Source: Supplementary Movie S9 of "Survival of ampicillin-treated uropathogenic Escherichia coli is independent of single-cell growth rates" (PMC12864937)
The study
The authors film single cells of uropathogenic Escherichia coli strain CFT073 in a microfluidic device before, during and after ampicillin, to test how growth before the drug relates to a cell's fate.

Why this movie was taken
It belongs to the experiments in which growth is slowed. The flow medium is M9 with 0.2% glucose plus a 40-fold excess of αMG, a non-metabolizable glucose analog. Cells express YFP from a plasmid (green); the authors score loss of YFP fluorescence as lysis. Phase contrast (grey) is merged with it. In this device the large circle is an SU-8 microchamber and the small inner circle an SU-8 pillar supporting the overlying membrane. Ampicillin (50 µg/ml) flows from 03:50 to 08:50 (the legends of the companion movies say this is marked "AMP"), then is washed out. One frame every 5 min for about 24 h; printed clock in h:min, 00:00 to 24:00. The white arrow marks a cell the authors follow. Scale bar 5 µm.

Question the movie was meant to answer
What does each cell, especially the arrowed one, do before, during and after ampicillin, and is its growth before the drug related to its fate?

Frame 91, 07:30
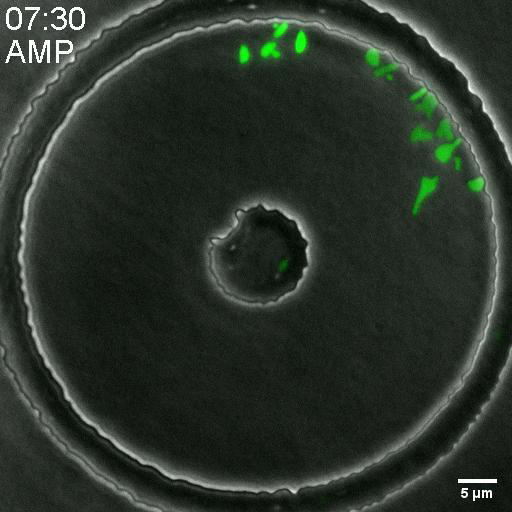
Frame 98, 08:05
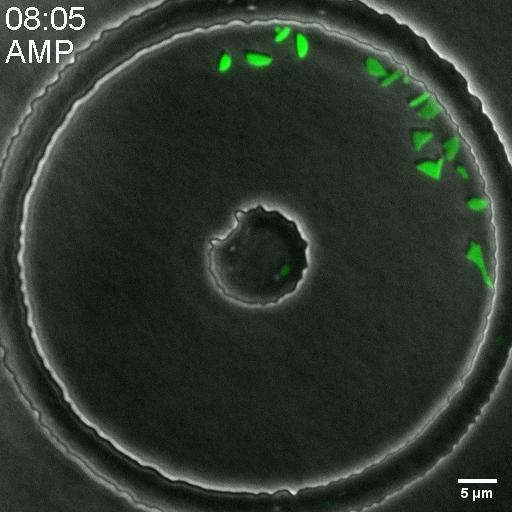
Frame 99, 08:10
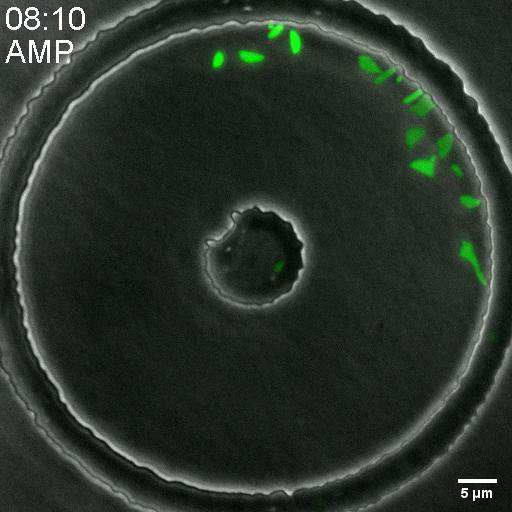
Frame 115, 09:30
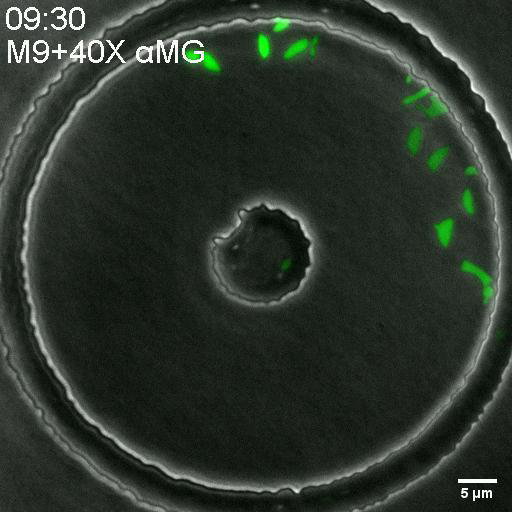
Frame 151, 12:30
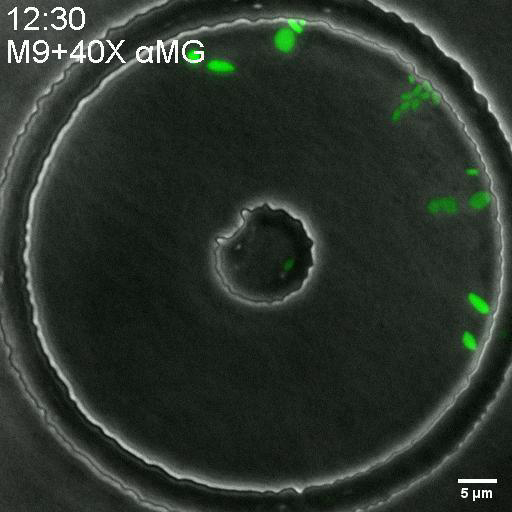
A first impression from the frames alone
Losses pause under drug and then cluster one and a half to two and a quarter hours after washout. Frames: only about two growers are lost under ampicillin, both by 06:30, and no loss is noted from 06:30 to 08:50. After washout, the swollen neighbour (by 10:30), the triangular cell (by 10:35), one dim cell (by 10:55) and the rounded body (by 11:05) all go within about 35–40 minutes. One rounds from spindle to sphere in a single interval at 10:00, and a bulb separates by 10:00. Inference: drug removal may destabilise wall-weakened cells, for example by restarting hydrolases, division or turgor before cross-linking is restored. A simple time delay since damage, or flow after the switch, is the alternative.

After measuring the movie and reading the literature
Damaged bacteria keep disappearing after ampicillin is removed
Four of about 13 ampicillin-deformed bodies in one chamber vanish within 35 minutes about two hours after the drug is washed out, but the authors' curves from about 2,000 cells show a slow continuing loss with no burst at that time.

The tests that would show a washout trigger, namely leaving the drug in, changing its duration, a sham medium switch and a lysis marker, cannot be run on these movies. The one available population test, the authors' Fig. 3c, shows no short peak after washout. The trigger is therefore unsupported, and its mechanism is untested.

Ampicillin weakens the wall, and deformed survivors may be lost later. Here, four of about 13 bodies vanish within 35 minutes: the arrowed cell's swollen neighbour and a triangular body by 10:30, a dim cell by 10:55 and a sphere by 11:05. Fluorescence falls in steps of about 5-17%, against 0.8% noise, and a detector finds all four. Focus and bleaching are excluded. Lysis is likely, but no ghosts are resolved, so detachment remains possible.

The pause needs correcting. Two to four cells are lost by 06:30, then none accepted until 10:25, which is 95 minutes beyond the drug. It is not specific to ampicillin being present. Four or five later losses follow at 14:05 to 19:05. Four of eight or nine in one 35-minute window has a chance of about 0.03-0.09, with the window chosen afterwards.

S7, with about 47 bodies, partly agrees: one or two accepted losses from 08:00 to 10:30, then nine from 10:30 to 12:50 (post-hoc P = 0.008 with one early loss). About eight follow in the next 3.5 hours. This goes against my reading, with cautions: I scored unblinded, total red also drops near 08:45-09:30, and S7 and S9 share disturbances near frames 41 and 98, so they are probably one run. S11 shows scattered losses before and after washout. S6 and S10 totals show no matching step, though totals can miss single cells. S8 is not testable.

The source paper already says some cells lysed after withdrawal and plots five hours past washout, from 2,004 cells. Hourly loss across hours four to eight, read by eye, is 0.05, 0.03, 0.06, 0.06 in one replicate and 0.07, 0.08, 0.08, 0.08 in the other, reaching about 0.10 by hour ten. The first replicate dips and then doubles, so a modest late rise is not excluded; a sharp burst is not seen.

The best explanation is continuing loss of damaged cells, already reported, with largely chance bunching in one chamber (about 65%). A fixed delay, a washout trigger and a shared device event remain possible. I did not open the images of Figs 1, 2, 4, 5 and 6 or the supplementary figures.

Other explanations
(a) Washout triggers loss by restarting hydrolases, division or growth (about 12%). For: 4 of 8-9 late losses at 1.6-2.25 h in S9; the S7 rise, 9 against 1-2. Against: no peak in 2 of 2 pooled curves; S11 losses at 08:30, 08:50, 09:00, then about 10:30-11:00, 11:40, 13:00, 14:20 form no cluster; no matching step in S6 or S10. Mechanism untested.
(b) Fixed delay since damage, about 6.7-7.3 h after drug onset (about 13%). Fits S9 and S7 as well as (a); the same data speak against it. Not separable with one drug duration.
(c) Shared flow or device event (about 10%). For: bodies relocate at 09:05; two distant losses fall in one interval; S7 and S9 appear to share disturbances near frames 41 and 98, so they are probably chambers of one run and their similar timing is not independent. Against: no whole-field disturbance at 126-134, nearby bodies remain, and some bodies round before loss.
(d) Focus, bleaching or threshold artefact: rejected; neighbours keep brightness.

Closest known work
Nearest, opened: the source itself, PMC12864937: same strain, drug, medium and device; reports and plots lysis after withdrawal. Left as new: only the timing within one chamber, 4 of 8-9 late losses in 35 min, which the pooled plot does not show as a peak.
PMC12074638 (opened in passages): single-cell E. coli before, during and after ampicillin, L-form-like changes, fission and recovery; other strains and device; no post-washout loss peak in the passages read.
Abstract openings only: PMC8372035 (single-cell mechanics of beta-lactam lysis); PMC4401780 and PMC12880740 (wall-deficient spheres or spheroplasts; the latter recover on removal). Four searches found no paper reporting a washout-triggered burst; this is not proof of absence.

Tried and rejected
First S7 pass used the wrong colour (cells are red there); redone on red. Total red in S7 was too blunt, though it showed drops of 2-7% near 08:45-09:30, where I accepted only one or two losses by eye; these may be overlay masking or unscored losses and would weaken the S7 contrast. The automatic S7 list held moved, merged and duplicate calls (06:10, 08:00, 10:50, 11:00 and others), removed by eye by one unblinded scorer; the 09:30 event may be two losses. Sensitivity is poor in the crowded field before about 08:00, so early and late S7 rates are not compared. S11 is at 10-min intervals with few bodies. S6 and S10 were checked only by total fluorescence and sample frames, which can miss single losses. Phase could not separate lysis from detachment. Fig. 3c hazards are read by eye. One script failed.

